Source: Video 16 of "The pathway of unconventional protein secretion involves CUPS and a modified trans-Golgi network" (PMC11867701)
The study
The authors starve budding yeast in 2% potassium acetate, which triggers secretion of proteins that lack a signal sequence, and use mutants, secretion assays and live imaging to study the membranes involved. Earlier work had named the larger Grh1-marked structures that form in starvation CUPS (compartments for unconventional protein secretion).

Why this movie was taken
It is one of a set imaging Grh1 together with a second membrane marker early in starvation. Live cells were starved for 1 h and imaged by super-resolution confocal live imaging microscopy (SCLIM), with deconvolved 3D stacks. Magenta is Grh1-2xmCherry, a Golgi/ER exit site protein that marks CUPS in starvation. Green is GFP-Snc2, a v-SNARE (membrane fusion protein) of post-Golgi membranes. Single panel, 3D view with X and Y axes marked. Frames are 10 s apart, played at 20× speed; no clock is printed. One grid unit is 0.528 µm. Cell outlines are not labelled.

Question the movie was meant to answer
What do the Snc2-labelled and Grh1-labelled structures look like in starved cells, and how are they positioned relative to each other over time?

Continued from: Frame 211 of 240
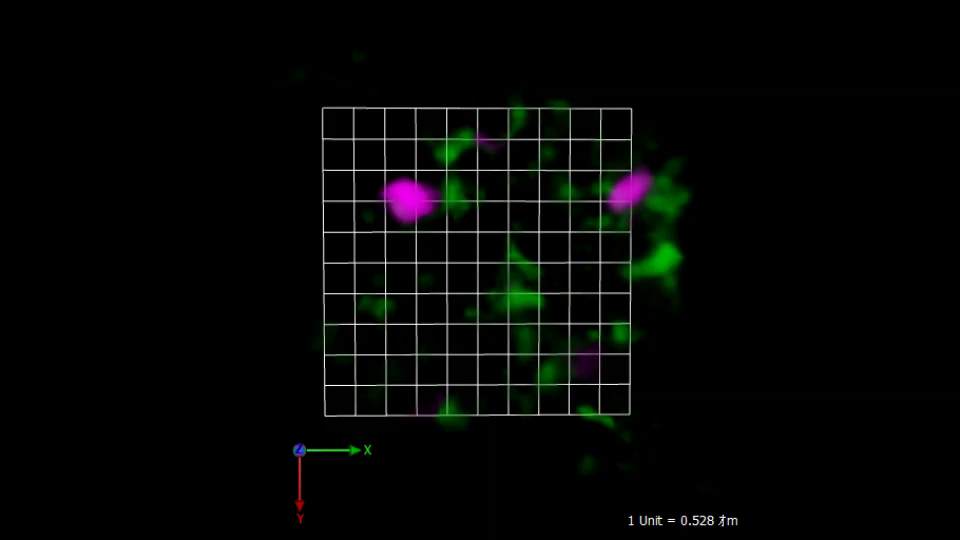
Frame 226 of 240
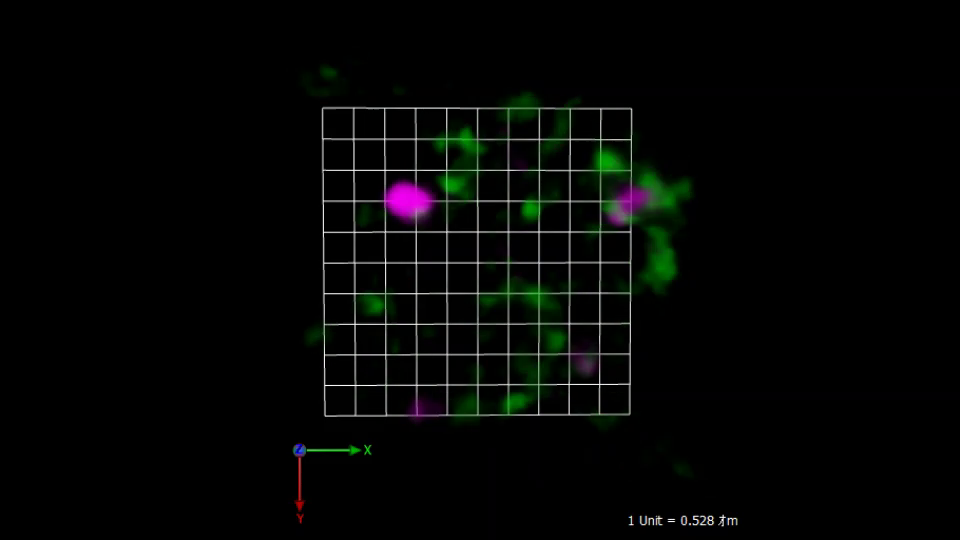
The right-hand Grh1 compartment appears to be remodelling in contact with Snc2 membranes. Its elongated body has dimmed and resolved into a lobe about 0.6 µm across and a spot about 0.3 µm across, with strong Snc2 overlap around the spot and at their junction. Snc2 also borders the outer flank, and a rounded Snc2 body has appeared or brightened just above. Fission of Grh1 membrane with local Snc2 mixing is possible, but so is a Snc2 membrane crossing in depth; the main lobe stays largely Snc2-free, so whole-body conversion is not shown. Grh1 signal has also been falling across the whole cell, to about half its starting level, so bleaching may add to the dimming.

The largest Grh1 body has stayed beside its Snc2 neighbour, about 0.2 µm away, with a small patch of overlap now on its lower edge. That neighbour's rod and patch are linked again by a curved membrane, so their division was incomplete or reversed. The lower-right Grh1 body has regained overlapping Snc2, while the central Snc2 mass has thinned into an arc. Snc2 membranes still reorganise faster than the largest Grh1 body.

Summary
Grh1 and Snc2 mark opposite ends of the yeast secretory pathway: ER exit sites/early Golgi, and post-Golgi membranes. After 1 h of starvation, Grh1 was already concentrated in a few bodies up to about 0.9 µm across, so their formation was not filmed. The movie holds 16 time points 10 s apart, about 2.5 min.

Snc2 membranes remodelled at nearly every step, while the largest Grh1 body stayed compact and largely Snc2-free. It extended and withdrew short tips (10-120 s), drifted about 0.55 µm away from its Snc2 neighbour (50-120 s), then moved back beside it by 140 s. On the right, a compact Snc2 mass became a cap around Grh1 (40 s), a tubule (50-80 s), a ring-like form (100-110 s) and a tubule again (120 s). Its contact with the Grh1 body there was lost and regained. Strong overlap at 40 and 110 s, each time on a small, dim Grh1 body, was followed within 10 s by a bright, largely separate one. Total Grh1 signal fell by about half, mostly after 60 s, and Snc2 by about a fifth, so late fading of Grh1 bodies may partly be bleaching. Overall, distinct compartments repeatedly came together without visible wholesale conversion.

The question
The movie answers the question partly. It clearly shows varied, rapidly changing Snc2 tubules, patches and ring- or cap-like forms beside mostly rounder Grh1 bodies. Their positions are predominantly adjacent, with repeated but reversible contact (frames 76, 106, 151 and 181) and occasional overlap (frames 46, 61, 166 and 226). Gaps opened beside both large bodies: from the tubule at the right-hand one at frame 136, and 0.3-0.6 µm or more from any sizeable Snc2 membrane at the largest one over frames 151-181. Continuous contact is therefore not required over these intervals.

It does not establish whether overlap is mixing or stacking in depth, whether contacts are tethered, or whether cargo passes. One cell region, 10 s gaps, possible clipping at the outer edge and uncertain identity of the right-hand body limit the conclusion, and no growing cell is shown for comparison.

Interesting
1. The largest Grh1 body was the most stable, while the right-hand body, beside large Snc2 masses, changed most. Snc2 contact might promote Grh1 turnover, or the bodies might differ in age. Confidence is low with so few bodies and a general loss of Grh1 signal; of two companion movies with the same markers, one lost Grh1 signal and one did not. Tracking many in full 3D, with a bleaching control, and photobleaching Grh1 would test exchange against contact.

2. The largest Grh1 body's tips often pointed toward Snc2, yet one lengthened after the neighbouring Snc2 spot disappeared (frame 151) and it tapered again across a gap of at least 0.4 µm (frame 181). A tether, cytoskeletal pulling or unlabelled membrane could shape them. Electron microscopy of starved yeast shows Grh1 in convoluted spheroidal networks of tubules and vesicles averaging about 200 nm (PMC4868542), so a 0.9 µm body may be a cluster, enlarged by blur, and its tips rearranged members of it. I am fairly confident of the shape changes, but not the cause. Faster imaging with tether mutants or actin disruption, plus correlative electron microscopy, could distinguish these.

3. Snc2 showed no continuous cell-surface outline, although in growing cells it is enriched in buds and collects on their plasma membrane when endocytosis is blocked (PMC13200705). Starvation might retain Snc2 internally, but low signal, thresholding or clipping could hide a surface pool, and no bud can be identified here. Confidence is low. Matched fed and starved cells with a plasma-membrane marker, and an endocytosis-defective Snc2, would test this.

